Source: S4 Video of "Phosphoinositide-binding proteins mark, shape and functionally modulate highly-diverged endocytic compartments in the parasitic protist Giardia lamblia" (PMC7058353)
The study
The authors examine proteins that bind PIP membrane lipids in Giardia trophozoites, the flagellated, proliferating stage, and test what PIPs and their binders do in fluid-phase uptake through peripheral vacuoles beneath the plasma membrane.

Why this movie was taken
Neomycin, a cationic antibiotic that binds PIP headgroups, mainly PI(4,5)P2, was used to reduce PIP availability before dextran uptake assays at 7.2 mM. This movie belongs to a four-movie dose series (0, 2, 7.2 and 15 mM) checking the condition of treated cells. It shows non-transgenic WB trophozoites after 50 min at 37°C with 15 mM neomycin, the highest dose. Single greyscale transmitted-light panel (looks like DIC; the paper does not state the optics for this movie), with no fluorescent marker. The printed clock runs from 15:30:56 to 15:32:08, about 72 s over 16 frames. Printed scale label 17.9 µm.

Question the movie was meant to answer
What are the motility and general condition of the trophozoites after this neomycin treatment?

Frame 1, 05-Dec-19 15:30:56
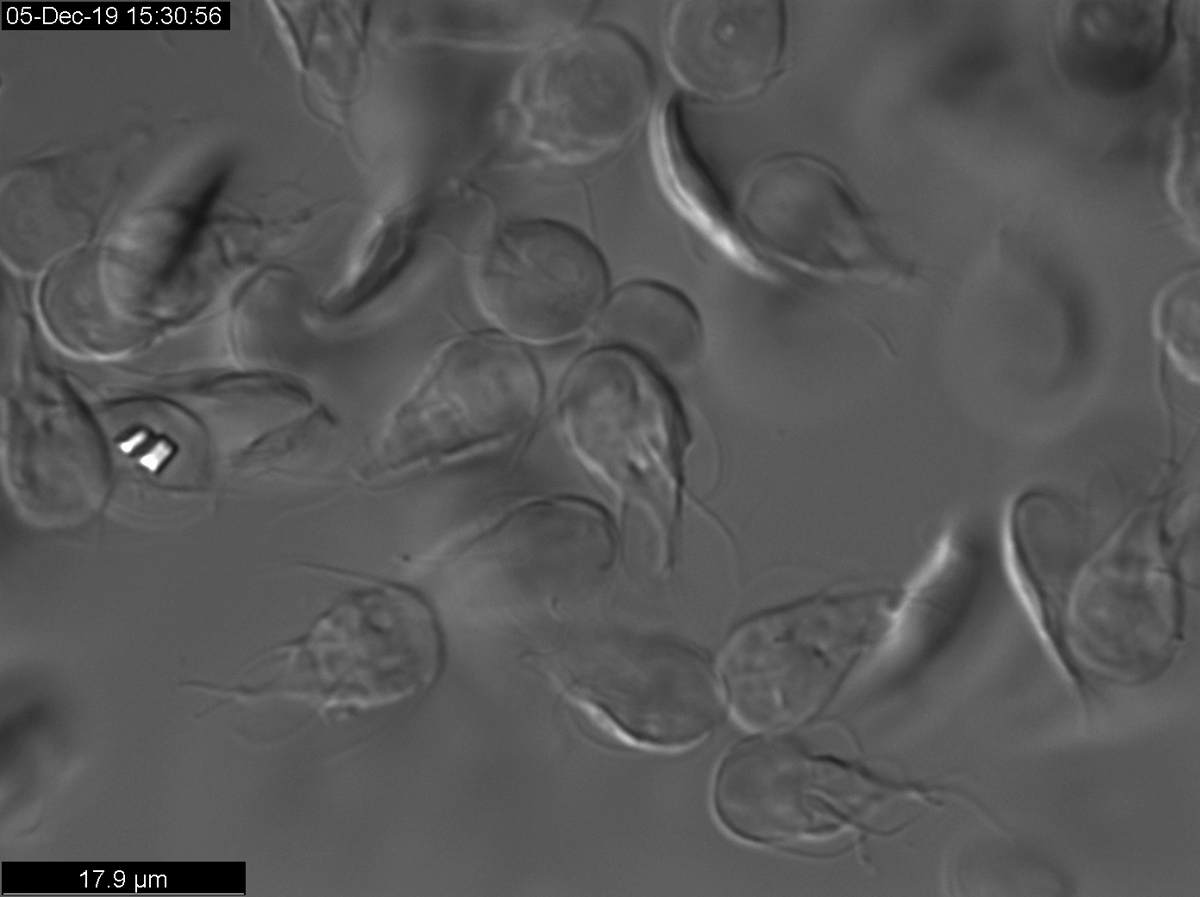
These are Giardia trophozoites, flat, teardrop-shaped cells that swim with four pairs of flagella and grip surfaces with a ventral disc, a microtubule-based suction cup. Beneath the plasma membrane, peripheral vacuoles take up fluid from outside; they are too small to resolve here. PIPs are thought to help recruit proteins to these uptake sites. Neomycin masks PIP headgroups, chiefly PI(4,5)P2, so the movie asks whether cells given the highest dose remain fit enough for any uptake defect to be read as specific rather than as general sickness.

After 50 min in 15 mM drug, many cells still keep their polarity and cytoskeleton: they have a broad anterior, a tapering tail and long flagella trailing behind, with sharp, continuous outlines. Several lie edge-on as thin curved profiles or out of the focal plane, so part of the population is not lying flat on the glass. In the central group, two cells look smooth and round beside pear-shaped neighbours; they could be swelling, or simply tilted so that the tail is hidden. Cells touch in small clusters, perhaps only from crowding. Intact flagella do not prove beating, and a single frame cannot show whether detached cells are swimming or drifting. The following frames must settle that.

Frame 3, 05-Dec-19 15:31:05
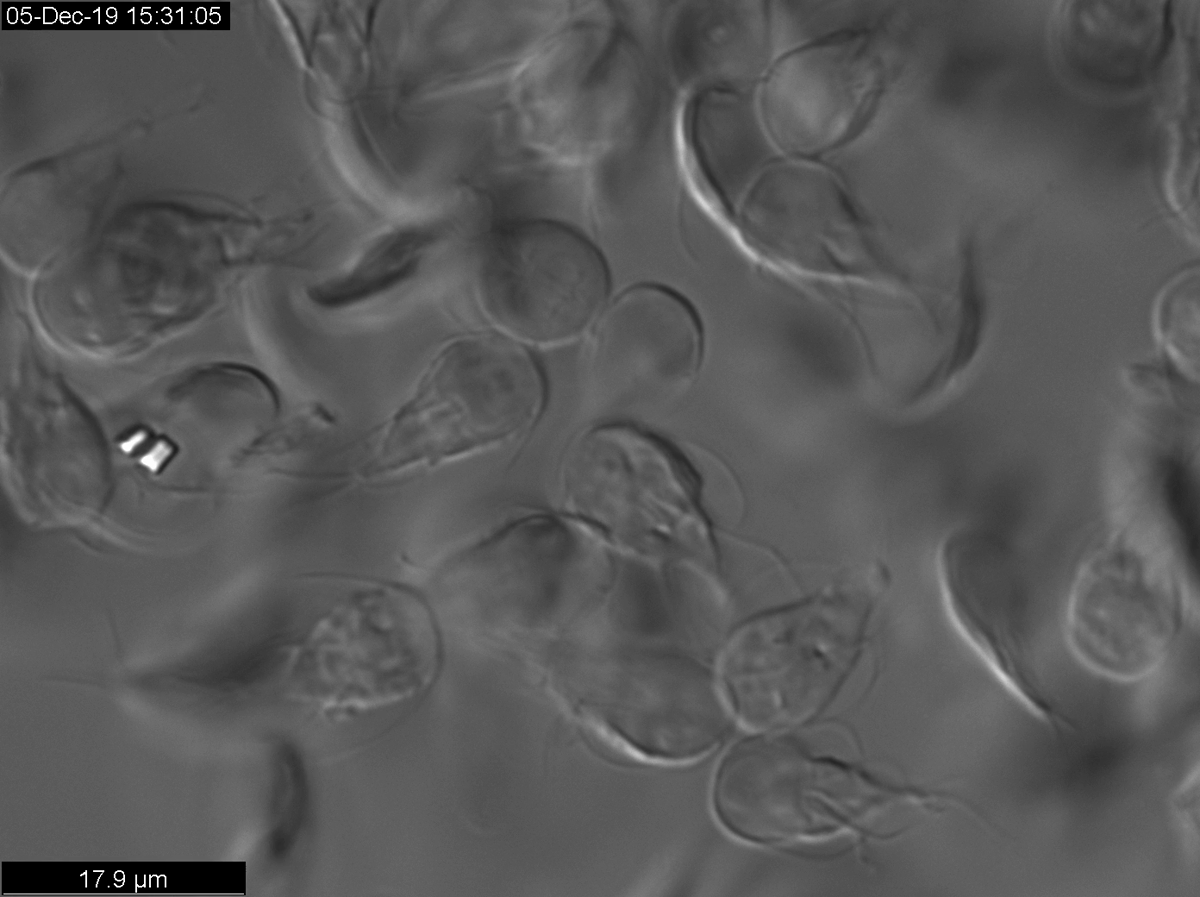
The population has split into cells that hold their place and cells that move freely above or between them. Over 9 s, the granular pear-shaped cell and the touching pair below the central group barely shift, consistent with disc attachment, although settling or sticking could look the same. Meanwhile, the edge-on cell beside that pair's tail end has left within about 5 s, and new edge-on and pear-shaped profiles have entered focus. Such turnover fits swimming, but fluid flow could also carry detached cells.

The central flagellated cell moves about 5–6 µm, tail-first and turning slightly. Giardia normally swims anterior-first and much faster, so this cell is probably drifting or being pushed. The edge-on cell on the right slides sideways and changes tilt, so it is not firmly attached. Frames seconds apart cannot resolve flagellar beating, which in untreated cells cycles several times a second. The two round cells stay intact without clear enlargement, which weakens progressive swelling as an explanation but does not rule out earlier swelling.

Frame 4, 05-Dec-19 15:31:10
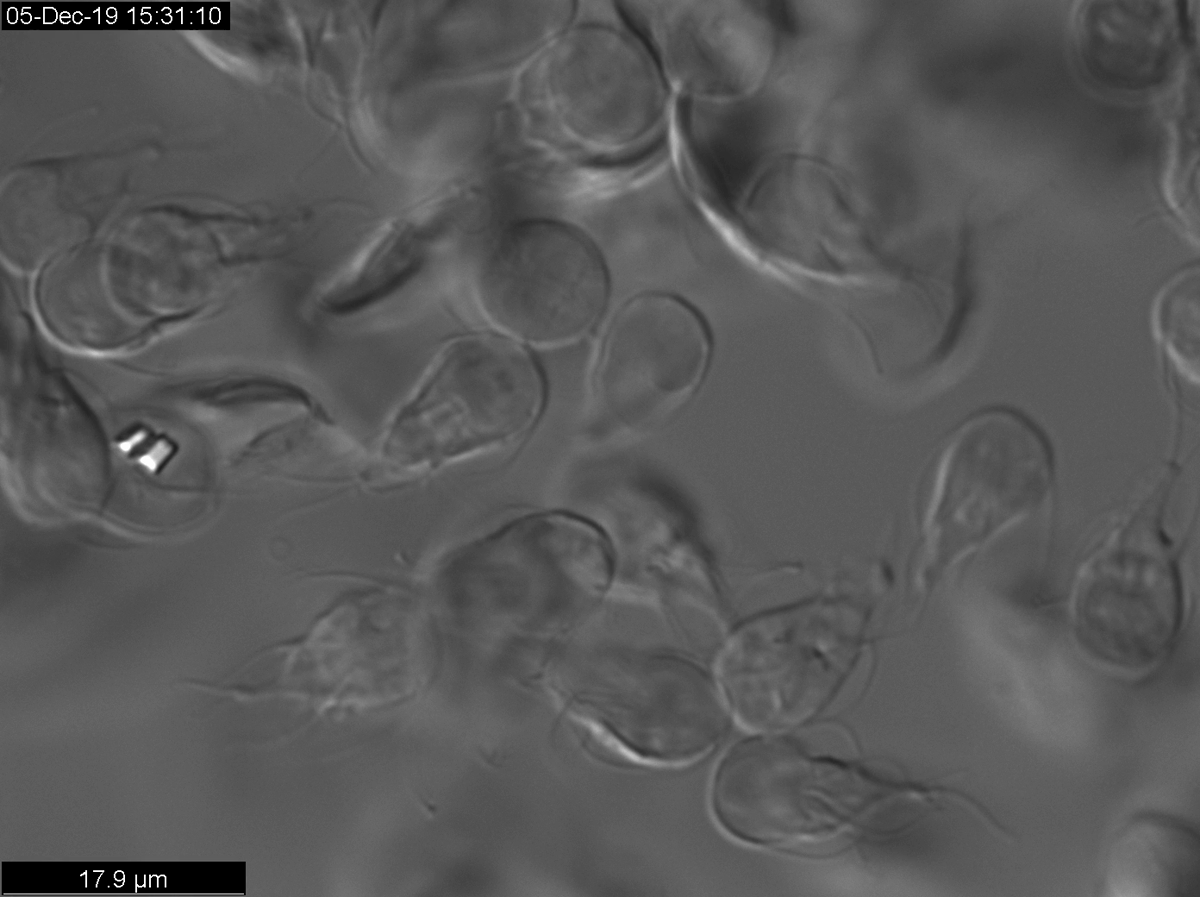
Loosely held trophozoites are reorienting in three dimensions while their neighbours stay put, and this helps with the question of swelling. The smaller of the two round cells now shows a narrowing posterior, so its roundness was at least partly a matter of tilt. The larger one remains smooth, round and in place, so it could still be swollen or seen end-on.

The central flagellated cell slips a further 2–3 µm tail-first and blurs as it leaves the focal plane, so it is not firmly held by its disc. Beside the open space, a defocused cell has moved off a broad cell that has hardly shifted since the start, and the tail and flagella it was covering show again. A flat pear-shaped cell appears about 10 µm from where the edge-on cell lay. That cell may have rolled and moved, or it may have left focus as a newcomer arrived; 5 s gaps cannot tell these apart. The touching pair barely moves, which argues against a uniform current carrying everything but not against local flow around anchored cells. No cell visibly lyses. Active flagellar propulsion remains likely but unproven.

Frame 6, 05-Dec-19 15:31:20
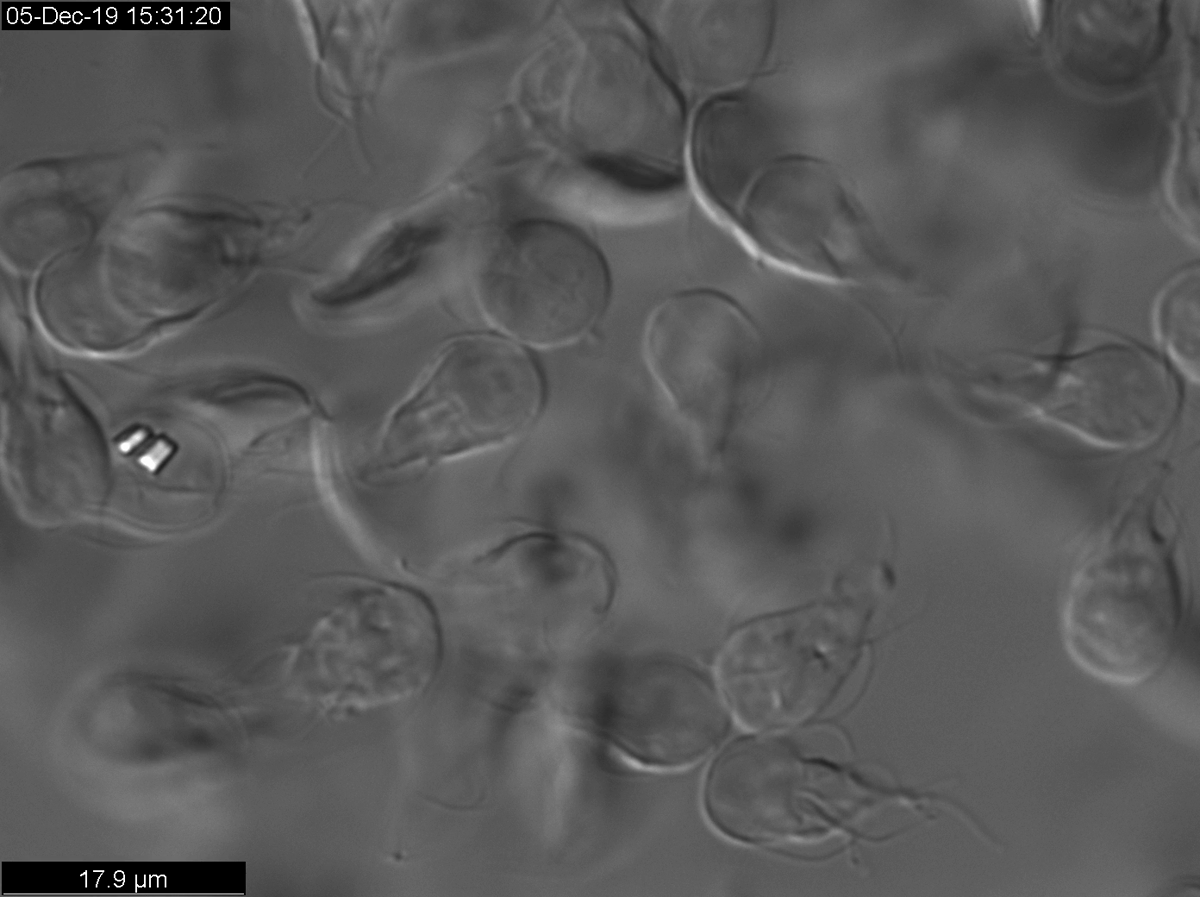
The smaller of the two round cells has swung about and drawn away from its larger neighbour, and its full teardrop outline now shows. It holds place for the first 5 s, then by 31:20 has shifted roughly 3–4 µm, its tail turning from oblique to pointing away from the cluster. Its polarity was therefore intact all along, and its earlier roundness was tilt. The larger round cell keeps its position and its width of about 9 µm, so it is not swelling over this interval, though earlier rounding remains possible.

Free cells continue to exchange quickly. The central flagellated cell has left focus altogether, and the flat pear-shaped cell beside the open space is gone within 5 s. A cell with its anterior against a neighbour at the edge then stays there; it may be the same cell, reoriented, or a newcomer. The touching pair and the granular cell barely move, so cells are probably moving individually, through flagellar beating or jostling. The lower cell's trailing flagella stay sharp and nearly fixed, but this does not prove paralysis: which of the four pairs they are is not clear, and frames 5 s apart cannot follow beating, near 9 Hz for untreated ventral flagella (PMC3150270).

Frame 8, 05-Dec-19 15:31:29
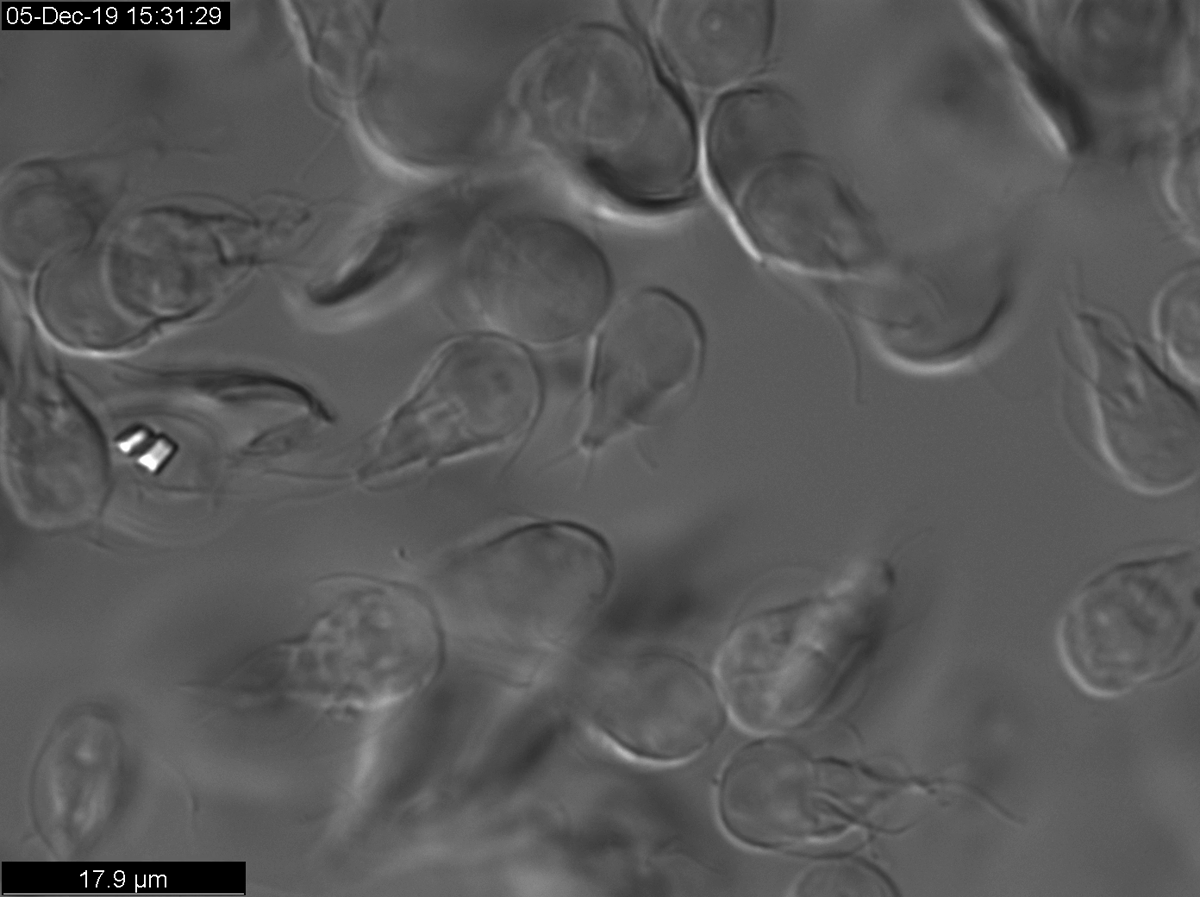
The free trophozoites are now pivoting and reversing course, which strengthens the case for self-generated movement over a steady current. The small cell that had drawn away from the larger round cell probably defocuses and then returns, about 4 µm back toward it, now narrower, with its tail swung round and fine flagella splayed at the tip. At the open space, the cell braced against its neighbour turns its tail by roughly 50° over 9 s. The broad cell below it, which had held its place to within about 0.5 µm since the start, also begins to turn between 31:25 and 31:29, its tail swinging by roughly 45°. A held cell can thus let go. Flagellar beating is the likely motor, although local eddies or jostling could also contribute.

The touching pair and the granular cell still hold their places to within about 1 µm, while edge-on cells come and go around them. The larger round cell now looks oval, about 11 µm across. Tilting or an overlapping cell explains that more readily than sudden swelling. No cell visibly lyses.

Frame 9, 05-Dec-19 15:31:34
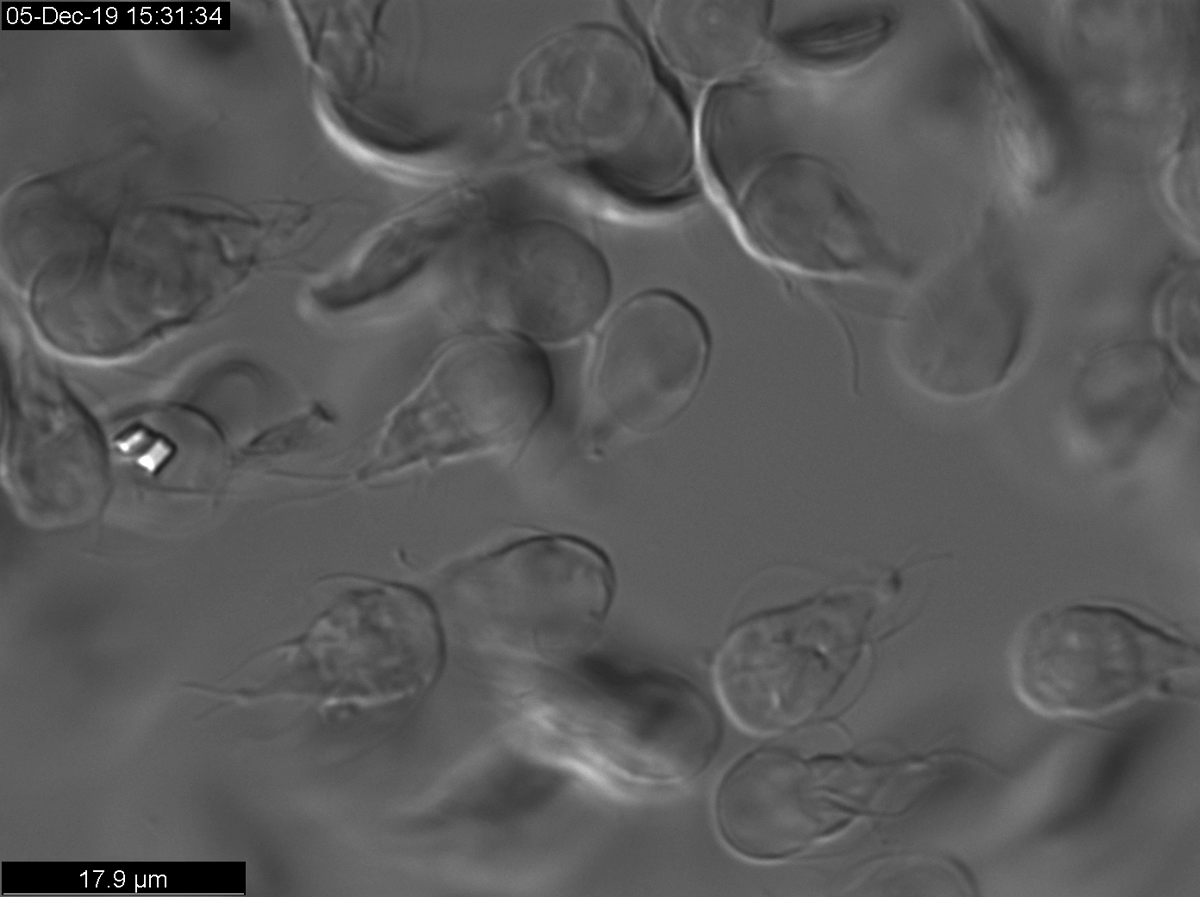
Cells beside the open space keep turning and shifting while most of their neighbours hold. The broad cell that had begun to let go has moved about 4 µm, its tail swinging on, in the same sense, until it lies level. Nearby, one cell now shows a full teardrop, and the tailed cell beside it has left focus. Such steady turning suits flagellar thrust better than passive drift.

The small cell beside the larger round one keeps its tail tip within about 1 µm while its rear flank fills out and its splayed flagella drop from focus. Its width grows only slightly, so this looks like a small tilt in place, not swelling. The larger round cell again measures about 9–10 µm, supporting tilt or overlap as the cause of its brief oval shape.

The edge-on cell over the touching pair has gone, revealing an intact pear shape with fine flagella at its tail. That upper cell and the granular cell hold position, but the lower cell has eased away by about 1 µm, opening a narrow gap, and its trailing flagella follow a different path. Beating, passive bending or tail flexion could each do this. A broad defocused body now lies over the third cell of this group. No cell visibly lyses.

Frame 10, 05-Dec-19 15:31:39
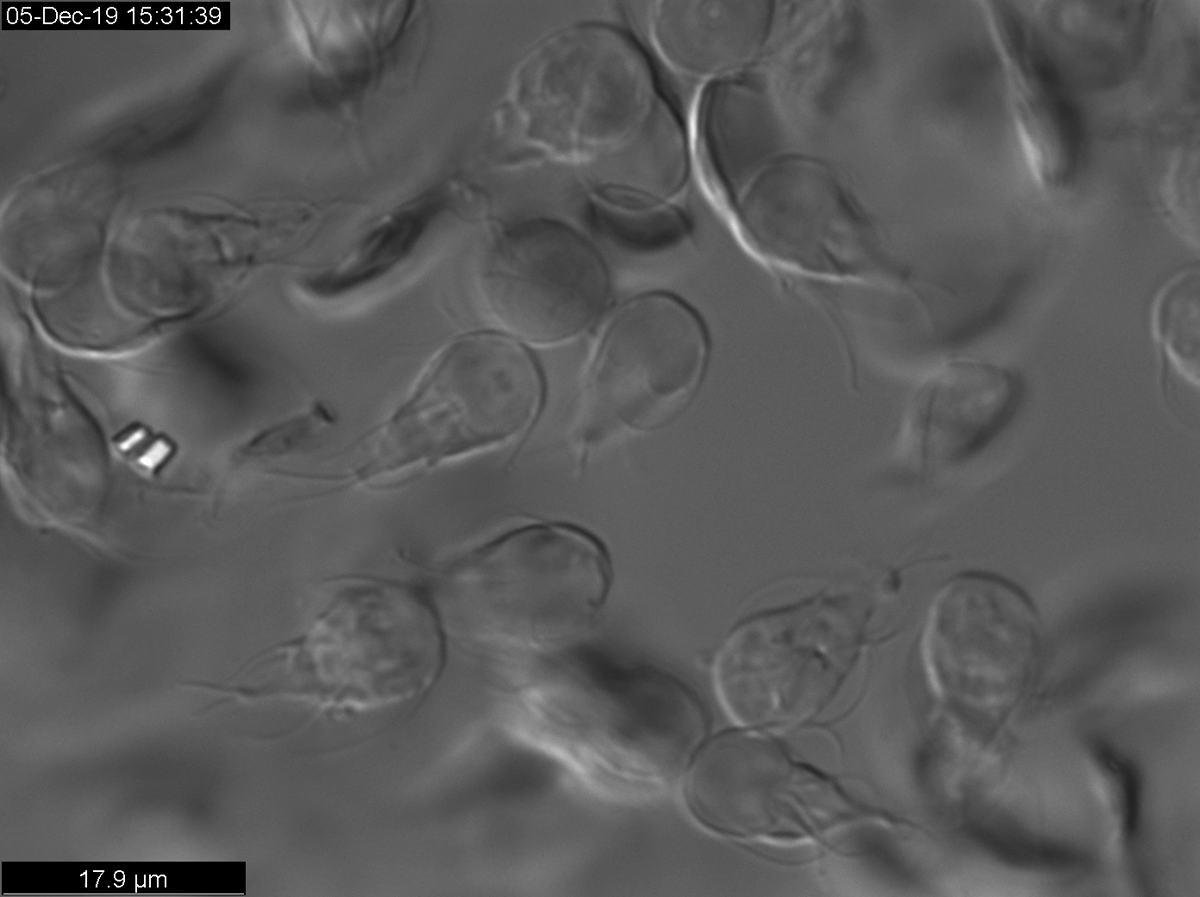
The lower cell of the touching pair is pivoting while its partner stays in place, so it is only loosely held. After easing away it touches again: its anterior slides about 2 µm and its tail swings from nearly level to oblique. With the upper cell and the granular cell still fixed, this looks like a local pivot against its neighbour, probably from flagellar activity or jostling rather than bulk flow.

Across the open space, the cell with a level tail is replaced by one about 8 µm away with its tail turned about 90°, in the same rotational sense as the turns of the previous 10 s. That continuity favours one cell swimming in a curve, although a newcomer cannot be excluded.

The blurred body beside the larger round cell has gone, and that cell shows a full outline still about 10 µm across. This favours overlap over swelling, though earlier rounding remains possible. The pear-shaped cell touching it also sharpens at the front, because a defocused body no longer lies over it, and has not moved. The small neighbour keeps its place and shows a clearer teardrop with a tail filament. No lysis is visible.

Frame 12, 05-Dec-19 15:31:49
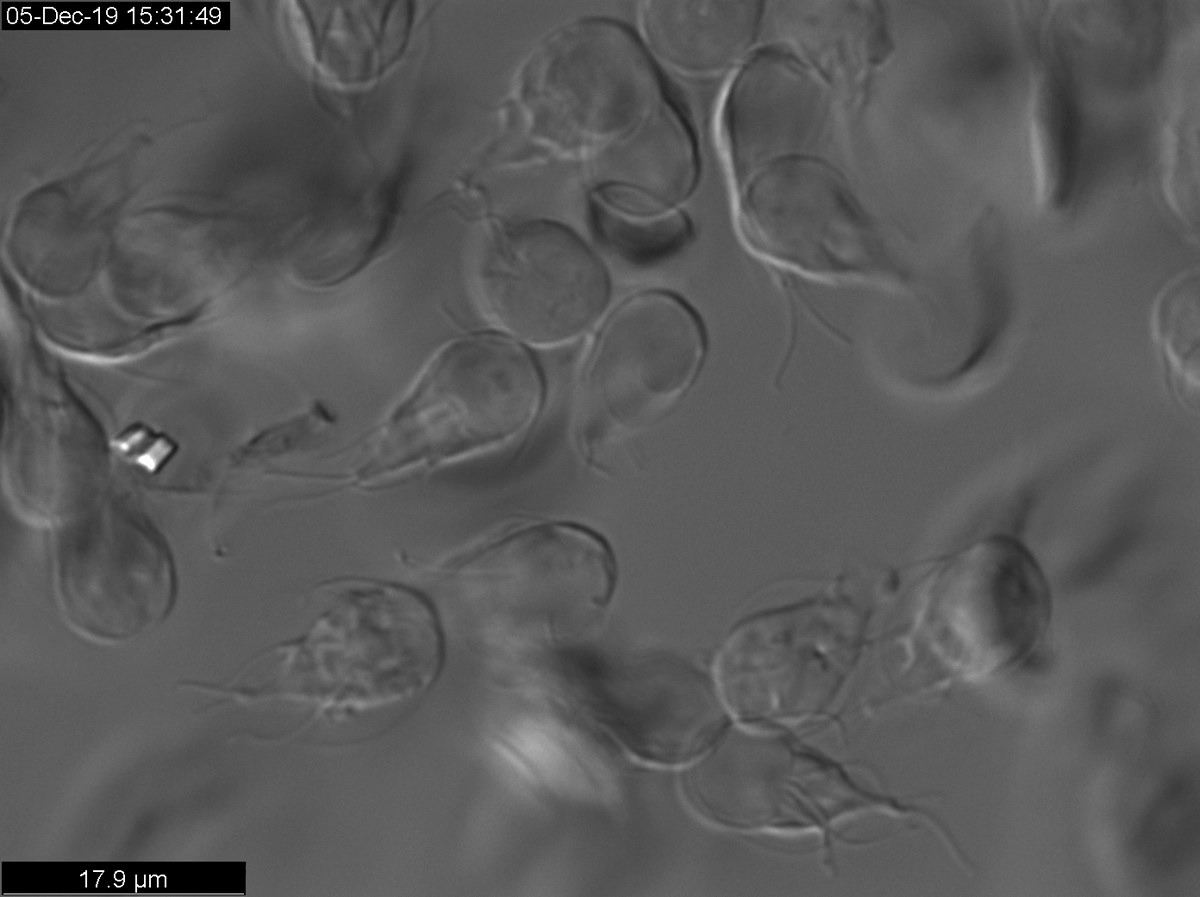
The cell that crossed the open space has probably gone from swimming to holding. Within 5 s its tail swings on by roughly 45°, in the same sense as before, to point at the touching pair, its front shifting only about 3 µm. By 31:49 its outline has not moved measurably, even though another cell, out of focus, lies across its front. Renewed disc attachment would explain this, though simple settling or being caught on its neighbour could look the same. In other work, weakened flagellar beating hinders the start of attachment more than its upkeep (PMC3150270), so settling would suggest working flagella.

The small cell beside the larger round one partly loses focus and then recovers its teardrop, which looks like rocking around a loose hold. On the round cell's other side, an edge-on cell keeps its outer end in place, swings the other end by about 5 µm and exposes a broader face. The lower cell of the pair slides its front nearly 1 µm farther against the upper cell and splays its rear flagella differently, by beating or passive bending. The upper cell, the granular cell and the pear-shaped cell touching the round one barely move. The larger round cell still does not enlarge, and no cell visibly lyses.

